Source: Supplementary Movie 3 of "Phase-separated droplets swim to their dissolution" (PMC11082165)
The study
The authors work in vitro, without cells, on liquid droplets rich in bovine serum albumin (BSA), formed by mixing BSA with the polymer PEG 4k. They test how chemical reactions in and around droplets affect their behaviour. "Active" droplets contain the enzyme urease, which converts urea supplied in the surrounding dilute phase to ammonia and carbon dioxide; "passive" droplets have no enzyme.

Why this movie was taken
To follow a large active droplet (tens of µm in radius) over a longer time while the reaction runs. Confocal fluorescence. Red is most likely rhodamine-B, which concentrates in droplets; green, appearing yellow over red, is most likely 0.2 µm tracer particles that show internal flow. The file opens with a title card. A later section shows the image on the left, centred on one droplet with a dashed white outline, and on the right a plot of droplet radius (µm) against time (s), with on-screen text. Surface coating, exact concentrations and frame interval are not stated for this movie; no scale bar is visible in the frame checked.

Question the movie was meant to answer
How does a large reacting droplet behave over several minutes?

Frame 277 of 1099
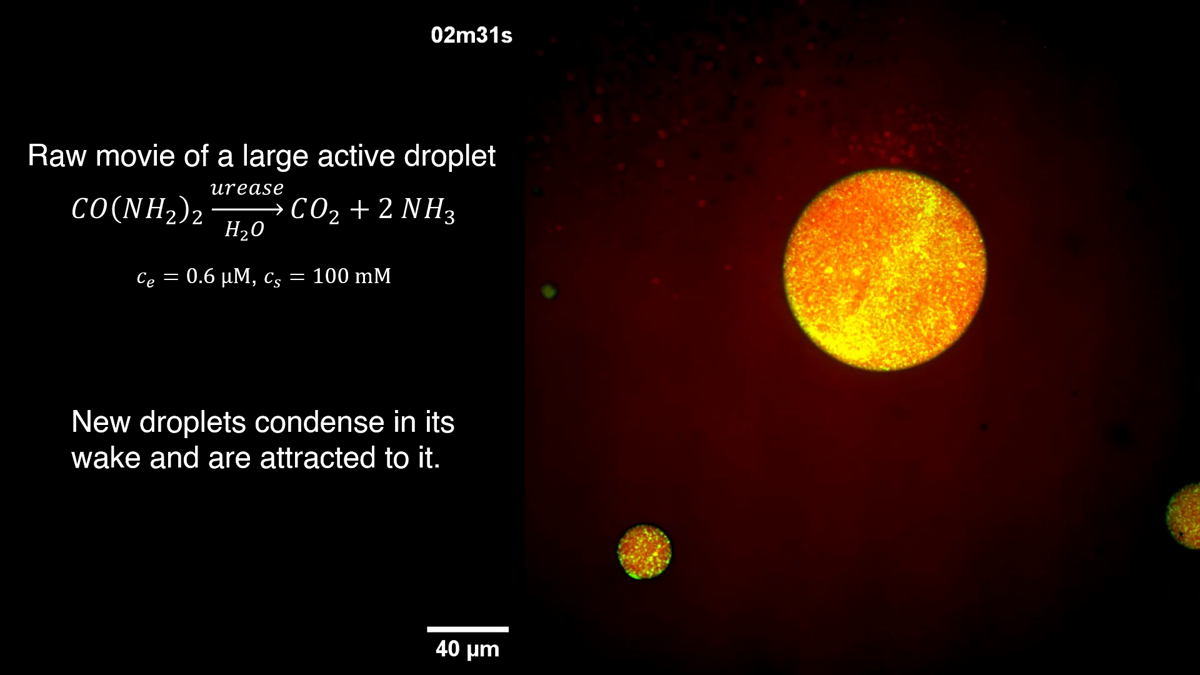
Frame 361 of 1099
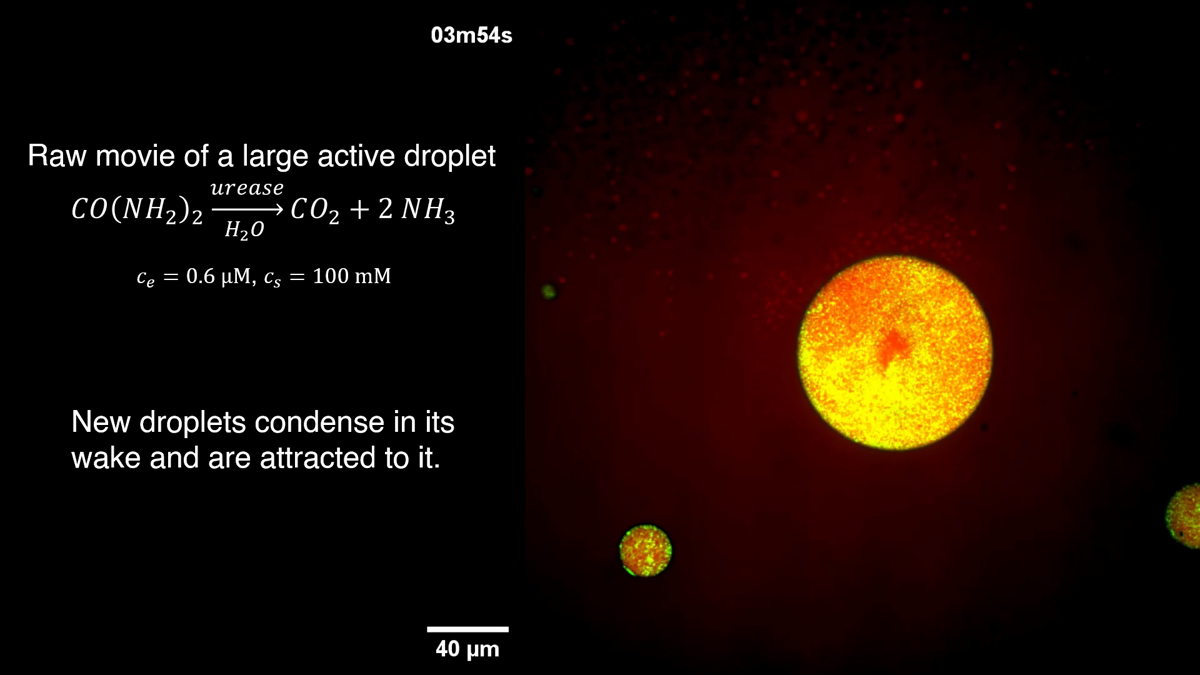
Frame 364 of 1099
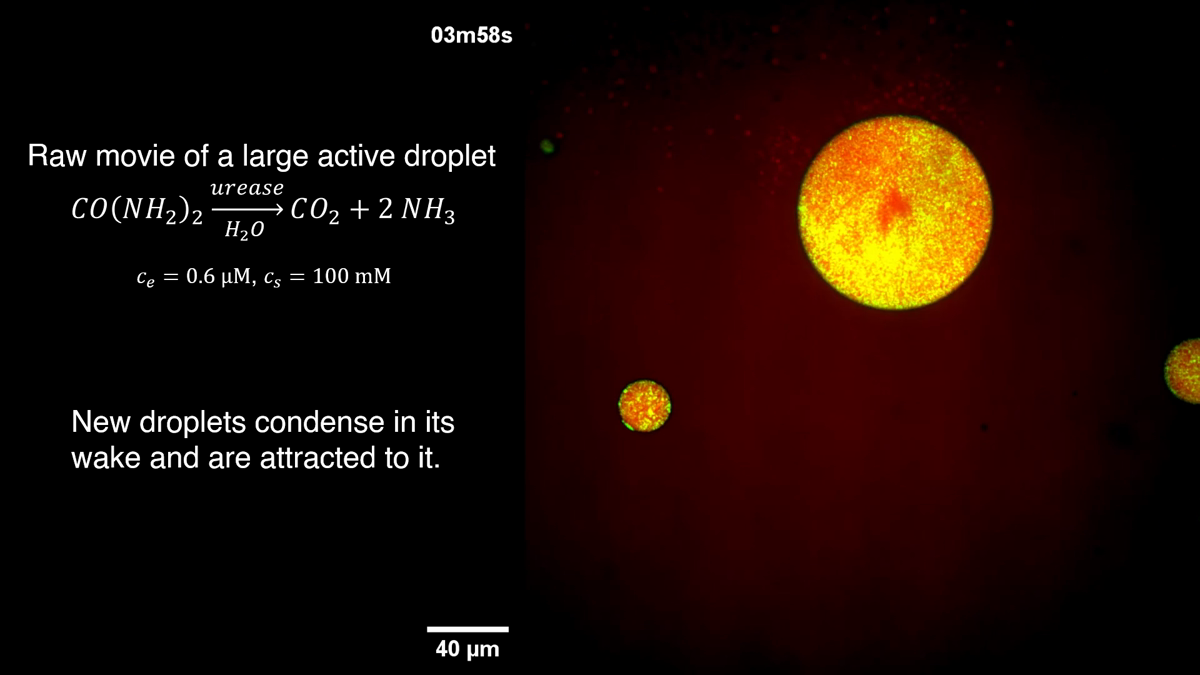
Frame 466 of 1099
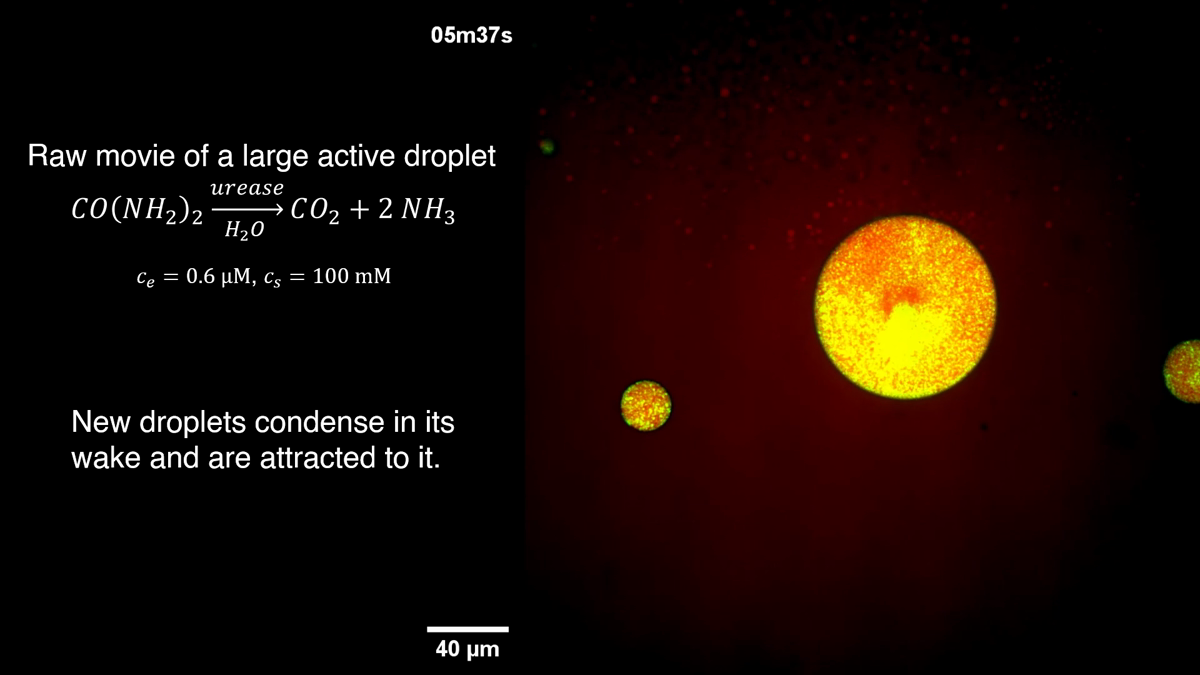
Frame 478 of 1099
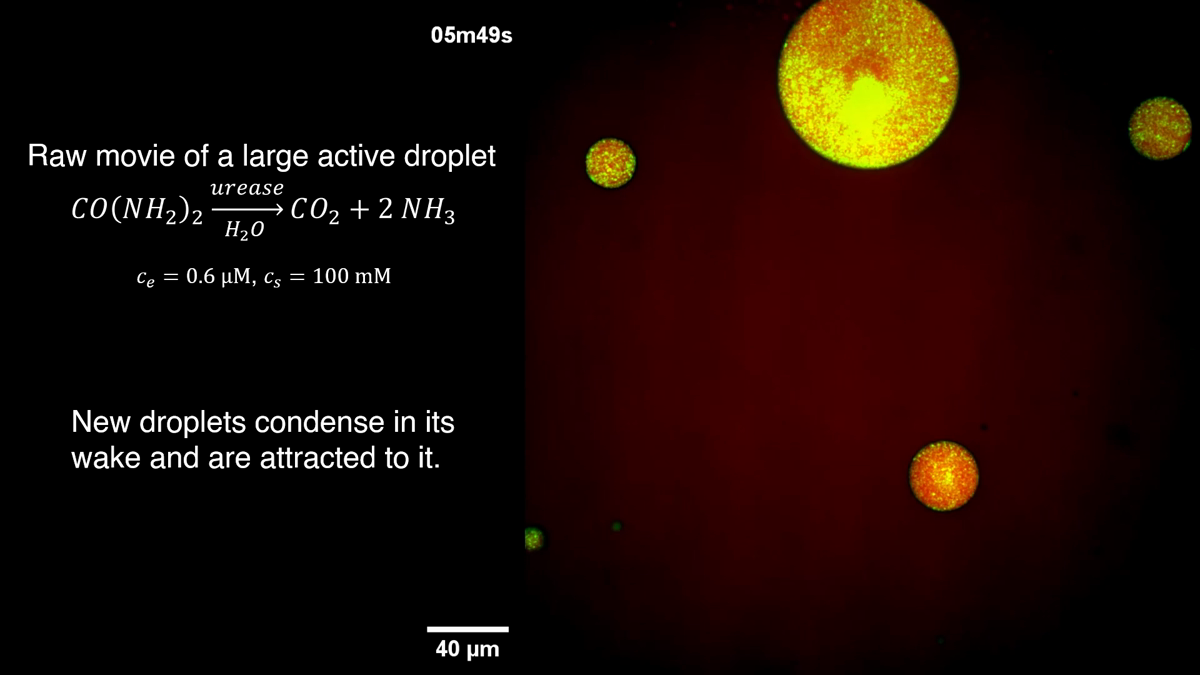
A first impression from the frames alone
The swimmer may already be aimed at a droplet about 300 µm away, long before either shows mutual attraction. I joined positions across the two field moves using the left neighbour as a fixed reference. The neighbour that later fuses then lay about 300 µm ahead at frame 277, and the droplet's heading from frames 277 to 361 points within a few degrees of it. From 364 to 466 the heading is a few degrees off, and from 478 to 616 it points at it again. Established knowledge: small molecules such as ammonia diffuse hundreds of µm in tens of seconds to minutes, so sensing at this range is possible. Inference: distant product sources may set the heading, so an apparently isolated swimmer may be steered by droplets outside the view. It is one path, and coincidence or persistence is quite possible.

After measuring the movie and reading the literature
Droplet's path to distant neighbour is probably coincidence
In this one path, a large enzyme-loaded protein droplet travels roughly toward a smaller droplet almost 300 µm away, but its speed and its swings in direction give no clear sign that it was steering toward that droplet.

The decisive tests, adding or removing a distant droplet and imaging the surroundings, cannot be run on this movie. The one natural removal, when the neighbour is consumed, goes partly against my reading. All that follows is one droplet on one path.

A large urease-loaded droplet (radius 50 shrinking to 42 µm) crosses the field and meets a 17 µm droplet. Was it aimed there from 300 µm?

The geometry holds. With fields joined by a near-static droplet, the neighbour was 294 µm ahead at frame 277 if it had not moved. In 3 of 3 stretches the net heading is within 5 degrees of the bearing.

The aiming does not show. Heading swings from -9 to +19 degrees while bearing hardly changes; at 180-210 µm it points up to 18 degrees away, and error does not shrink on approach. Far away, 6 of 10 turns go toward the neighbour, close by 5 of 6.

Speed is the stronger test. A growing pull should speed the swimmer about four-fold; it stays at 0.50 then 0.49 µm per frame, exponent -0.01, interval -0.14 to 0.15. The same tracking sees the neighbour accelerate from 0.016 to 0.95 as the gap falls from 131 to 44 µm. Using the paper's scaling, the neighbour's pull looks about 27 times too weak, an inference that fails if the neighbour was pinned.

Against this: after fusion the swimmer slows from 0.48 to 0.07 µm per frame, then restarts at 0.37 toward the lower right, where no droplet is visible. The stall is what loss of a target would give; fusion stirring the internal flow is the other option. An earlier fusion was followed by recovery within about 20 frames. The stall also weakens tilt and simple persistence.

The source paper plots attraction only to 100 µm and saw no swimming toward primaries under 25 µm radius. Its pH clouds fade within about 60-150 µm. It uses this movie for dissolution only. In one Movie S1 clip, headings fit visible nearby sources within 5 degrees in 6 of 11 windows; 300 µm cannot be tested there.

Alignment alone is weak evidence: side droplets predict a similar early course, and any heading within 13 degrees would have hit a neighbour chosen afterwards.

Best reading: coincidence, then ordinary attraction near 100 µm, about 65%. What drives the constant speed is untested: self-propulsion, unseen sources or a broad gradient remain.

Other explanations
1. Steering by this neighbour from about 300 µm (12%). For: mean alignment; stall after fusion. Against: flat speed, no convergence, weak source.
2. Visible side droplets set the heading (10%). For: at 277-361 left plus right droplet alone (R³ weights) already predict 17 deg right of down, 15 with the neighbour, observed 4.5 (right droplet at its later full-view position). Against: after 517 they should pull sideways or back (70-141 deg), yet course and speed hold.
3. Unseen larger droplets or a sample-wide gradient (25% as drive). For: constant speed, restart at 48-36 deg after the stall. Against: nothing seen; the stall.
4. Persistent self-propulsion (20% as drive). For: constant speed, wake of new droplets behind. Against: the stall after fusion; products attract these droplets, so leaving its own trail is not obvious; no isolated control.
5. Tilt or sliding (7% as drive). Against: the stall and the change of heading after fusion; R² law predicts -31%, measured -3 ± 5%. Linear R not clearly excluded; small static droplets may be pinned.
6. Stitching error (<3%): blended frame shows both fields; references agree.
Figures for 3-5 concern what powers the motion and may coexist with coincidental alignment.

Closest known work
Nearest: PMC11082165 (opened), same system, distance-dependent attraction plotted to 100 µm; nothing found on a 300 µm aim, and its size rule speaks against a 17 µm source.
PMC8560906 (opened by keyword): pinned droplets of the same kind, internal flow points to the neighbour; no swimming path.
PMC11223496 (opened by keyword): simulated reaction-driven motion of condensates; its reference list names Demarchi et al., PRL 2023, on self-propulsion of enzyme-enriched condensates (title only, not read).
PMC10520641 (opened by keyword): all-aqueous swimmer with symmetry breaking and trail memory, centimetre-scale dish, liquid surface.
PMC9214524 (abstract only): droplets steered by repulsive trails.
Left as new after these: only the unexplained constant speed of one swimmer with no strong source in view; the 300 µm aim is not established.

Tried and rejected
Area centroids at 477-497 were cut by the top edge; circle fits replaced them, though the approach speeds from a check use centroids. Source-sum headings do not separate neighbour from side droplets early on. S1 window 1140-1185 probably spans a stage move; dropped. My earlier S1 count of 7 of 11 was for 6 deg; within 5 deg it is 6 of 11. Before frame 251 the swimmer is not a clean control: heading 155-145 was nearer the closest droplet (143-141) than the R³ sum (123-121); the R sum (135-132) was between. Not possible here: isolated active droplet, enzyme-free droplet of equal size, view of the surroundings.

